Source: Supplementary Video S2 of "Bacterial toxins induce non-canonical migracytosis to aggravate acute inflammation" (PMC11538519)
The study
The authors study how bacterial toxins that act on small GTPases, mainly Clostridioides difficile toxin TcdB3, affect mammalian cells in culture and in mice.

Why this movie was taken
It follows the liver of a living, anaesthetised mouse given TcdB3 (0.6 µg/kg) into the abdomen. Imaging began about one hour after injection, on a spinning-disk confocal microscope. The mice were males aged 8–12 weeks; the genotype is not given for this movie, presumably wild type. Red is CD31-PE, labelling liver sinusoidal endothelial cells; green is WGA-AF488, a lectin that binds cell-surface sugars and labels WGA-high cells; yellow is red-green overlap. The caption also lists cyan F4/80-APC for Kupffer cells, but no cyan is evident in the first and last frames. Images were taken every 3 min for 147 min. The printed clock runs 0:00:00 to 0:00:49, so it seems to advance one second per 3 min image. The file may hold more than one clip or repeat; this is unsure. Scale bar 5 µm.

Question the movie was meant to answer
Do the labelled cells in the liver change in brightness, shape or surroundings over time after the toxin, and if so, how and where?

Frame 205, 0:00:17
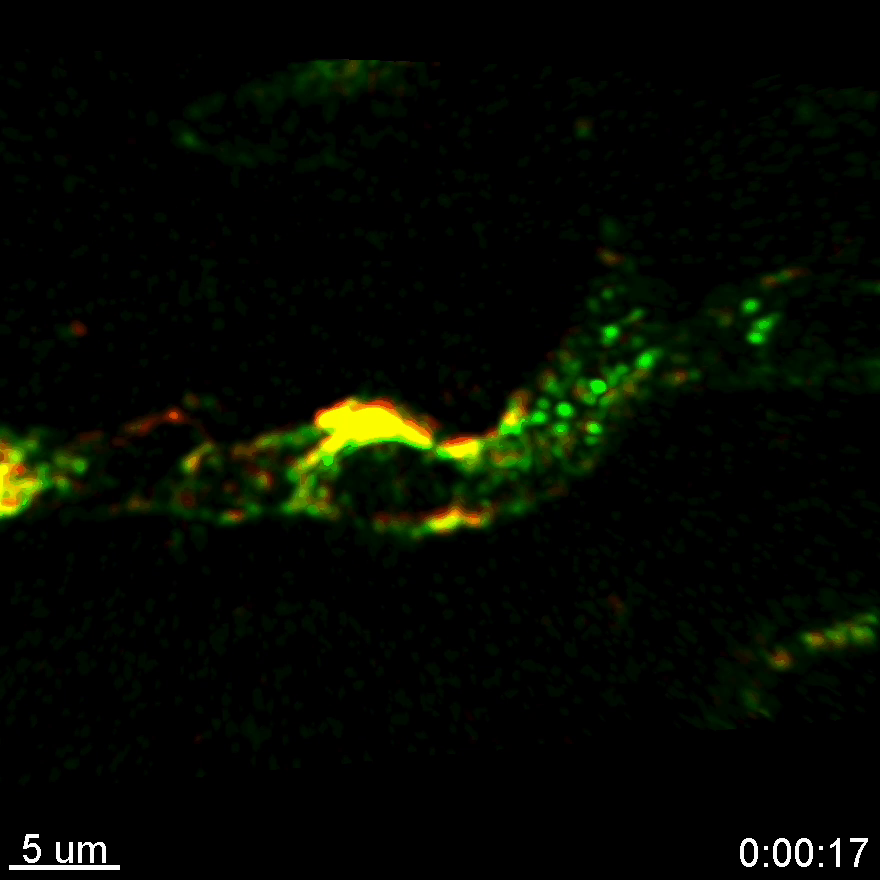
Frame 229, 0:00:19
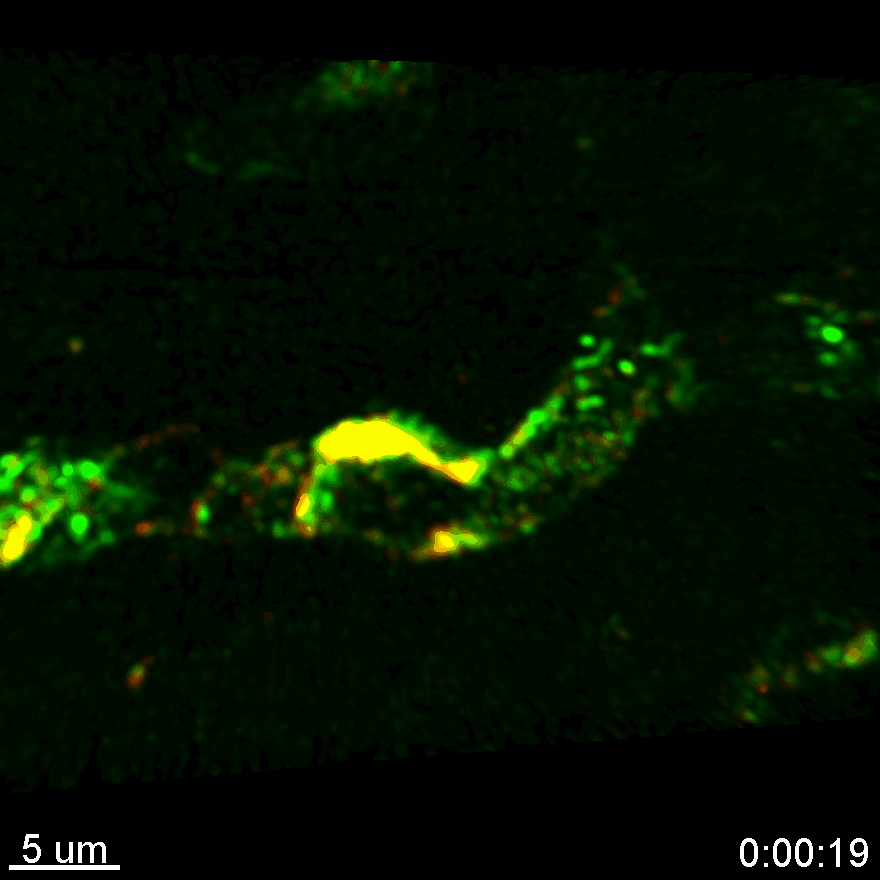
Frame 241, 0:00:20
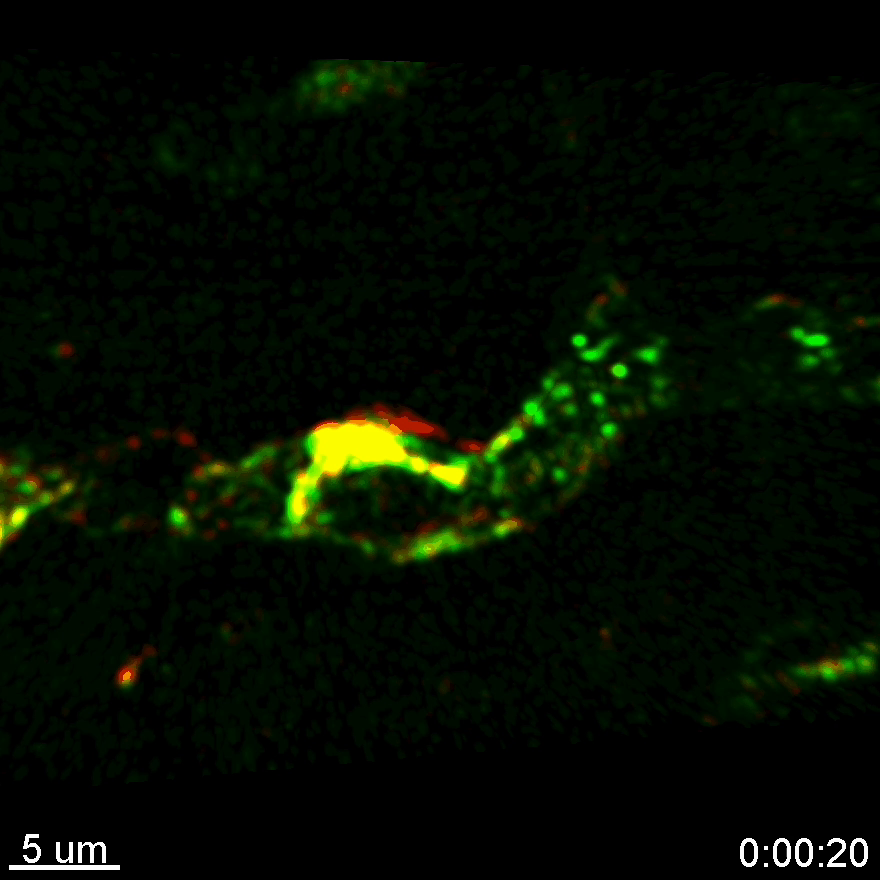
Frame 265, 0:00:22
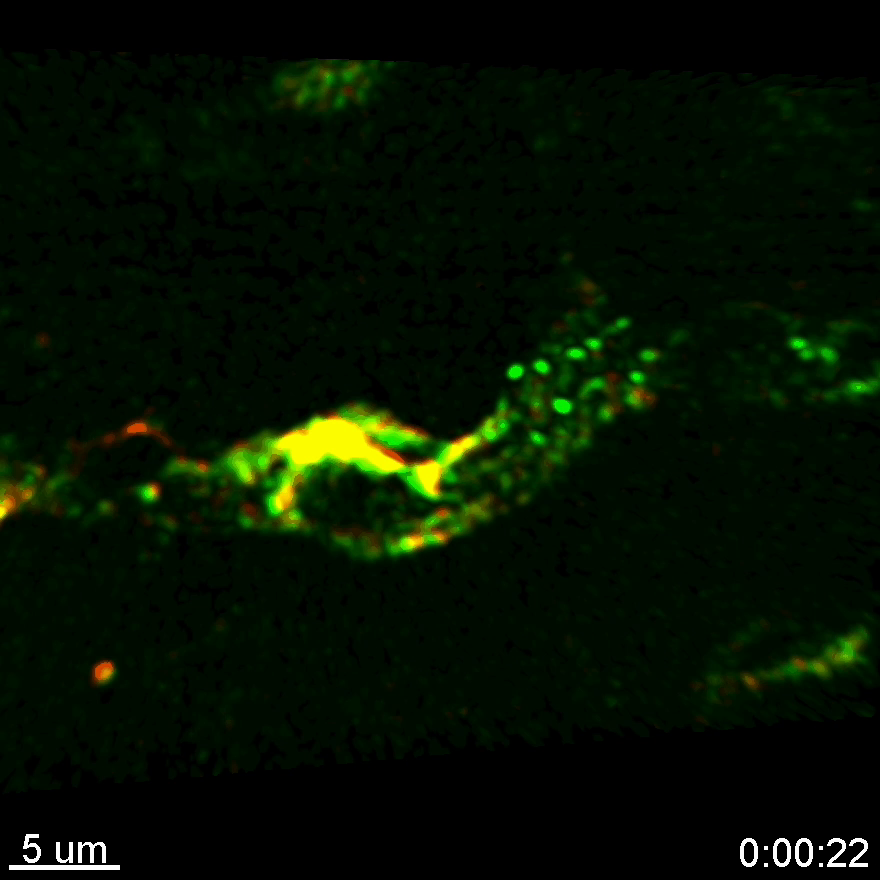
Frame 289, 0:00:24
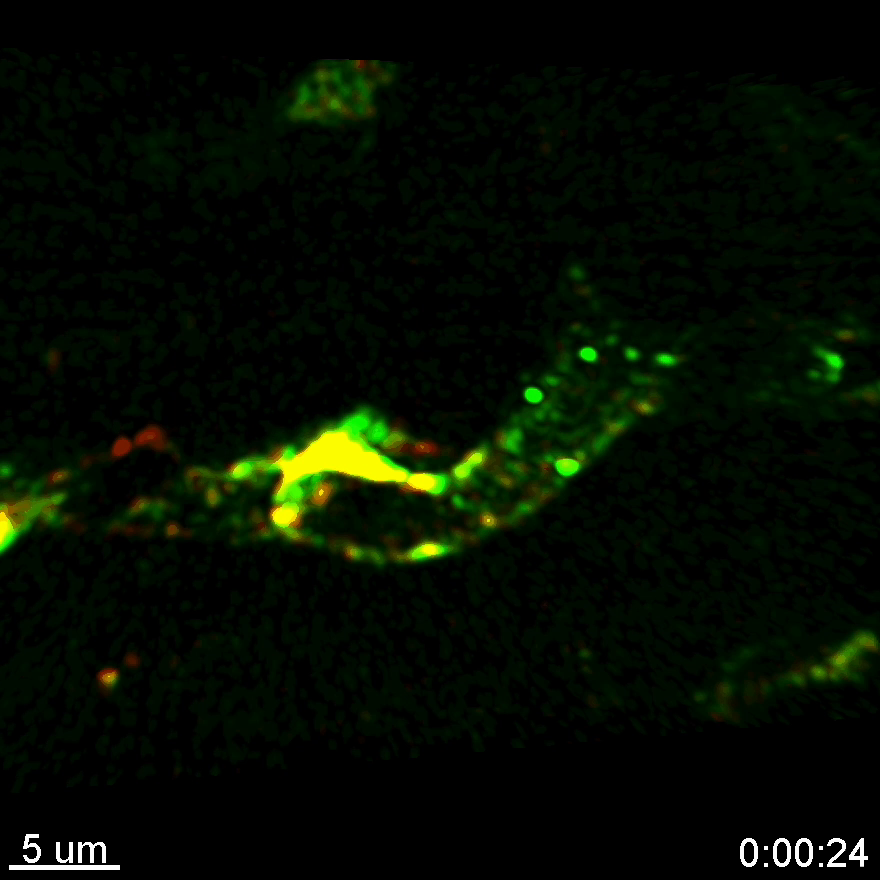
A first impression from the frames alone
WGA mesh resolves into large, lasting WGA puncta only in some stretches of vessel. Seen: at the bend a fine WGA–CD31 mesh is gradually replaced by fewer, rounder, brighter WGA bodies up to about 1 µm, which remain for the rest of the movie. The top and lower vessel profiles carry both labels late in the movie but still look finely speckled, without a lasting set of large WGA-only bodies. Inference: the puncta are not simply the result of longer lectin exposure, because other labelled membrane in the same field does not convert. The process may be limited to one cell or its former footprint, such as migrasomes left by a retracting WGA-high cell or strong endocytosis by one endothelial cell. Known from other work cited in the notes: WGA labels migrasomes and this size fits them, but sinusoidal endothelium is also highly endocytic.

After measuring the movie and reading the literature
Sugar-dye spots form mostly at one vessel bend
In the liver of one toxin-treated mouse, a sugar-binding dye gathers into large round spots at one vessel bend and hardly at all in two vessel pieces at the picture's edges; the paper calls these spots migrasomes, but its own toxin-free mice also show the dye becoming spotty with time.

What cannot be decided comes first. No z-stack, endosome or Tspan4 marker, or vehicle movie is available, so neither the toxin's role nor the side of the membrane on which the bodies lie can be tested here. Everything seen comes from one bend in one field of one mouse.

At that bend the WGA pattern does change. Round green-only bodies rise from 2.3 to 8.4 per image over 50 images. Green in bodies doubles while green in the mesh halves, and the sum stays nearly constant, so label is being redistributed. Two parts of the first reader's account are weaker than they look. Apparent enlargement is uneven and partly clipping. The population lasts, but single bodies could be followed for at most 60 min, and only 4 of 314 tracks reached 10 images.

The top edge profile has no body in 50 of 50 images; the bottom has none in 44 of 50. Synthetic bodies placed there are found 67 times in 72 at each. Yet both profiles are cut by the field edge and have lower fine contrast. Large green bodies also appear at the left end of the same sinusoid in two images, and one appears in the bottom profile at the close. 'Mostly at the bend, in this optical section' is what is shown.

The paper already shows these bodies: Fig. 4c is this field, with arrowheads, and calls them migrasomes. It does not compare segments.

The reader argued that uneven conversion rules out longer lectin exposure. I think not. WGA was given once, about 20 min before imaging. In Fig. 5g WGA becomes more spotted between 30 and 90 min in a saline-treated wild-type mouse and in a toxin-treated Tspan9-/- mouse. An untreated endothelial cell in Fig. S9c holds large WGA-positive bodies. Chen 2019 found most pulsed WGA endocytosed within an hour. I lean to uptake, about 52%. Against it, Fig. 4b shows similar, partly hollow bodies in toxin-treated liver stained after fixation, where live uptake is not needed, and the Fig. 5g spots look finer. Migrasomes keep about 37%. Movie S1 shows culture migrasomes on retraction fibres; none are resolved here.

A caution on size: the movie's bar and the Fig. 4c bar disagree by about 1.6-fold, matched by eye.

The useful next step is to count bodies per vessel segment in the existing saline and Tspan9-/- recordings, with an endosome marker.

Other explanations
1. Migrasomes from TcdB3-damaged LSEC (authors' reading), about 37%. For: Fig. 4b post-fixation bodies of similar size; TEM vesicles beside shrunken LSECs; bodies beside a cell body that becomes bright and compact while the wall mesh thins. Against: no retraction fibres or rings resolved, unlike S1; CD31 absent from bodies though the cell is CD31-positive; mock vessels spot too.
2. Blebs, debris, platelet or leukocyte material on the wall, about 8%. For: single tracks are short, longest 60 min; left-end bodies come and go within 3 min. Against: population stays at the bend for the rest of the movie.
3. Display, deconvolution or focus as the whole cause, about 3%. For: some images deconvolved, rising clipping. Against: rising region-limited count, spike-in control.
For LOCALITY alone, edge cropping or optical section is a serious rival, about 45%.

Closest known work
Nearest: PMC11538519, the source paper (opened): same field and bodies, called migrasomes. Left as new: only the uneven distribution between segments, in 1 field. Next: PMC6389894, Chen 2019 (opened): WGA labels migrasomes, vesicles up to 2 µm, but most pulse-labelled WGA is endocytosed within 1 h; cultured cells, no toxin, no vessel. PMC8795706 (opened, passages): review, strong LSEC endocytosis of antibodies; no WGA. PMC7396565 (abstract only): very high LSEC endocytic capacity. PMC5953990 (abstract only): WGA itself induces endothelial nanotubes.

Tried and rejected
Loose LoG count rejected because early mesh speckle gave about 8 detections; replaced by a stricter filter. Counting failure at the edges rejected by lower thresholds and spike-ins; defocus not excluded. A global focus jump at images 19 and 30 not supported, since the bend hardly changed. 'Single bodies last for over 90 min' and 'bodies steadily enlarge' were withdrawn after tracking and clipping checks. Two searches for WGA or uneven LSEC uptake in vivo found nothing closer.

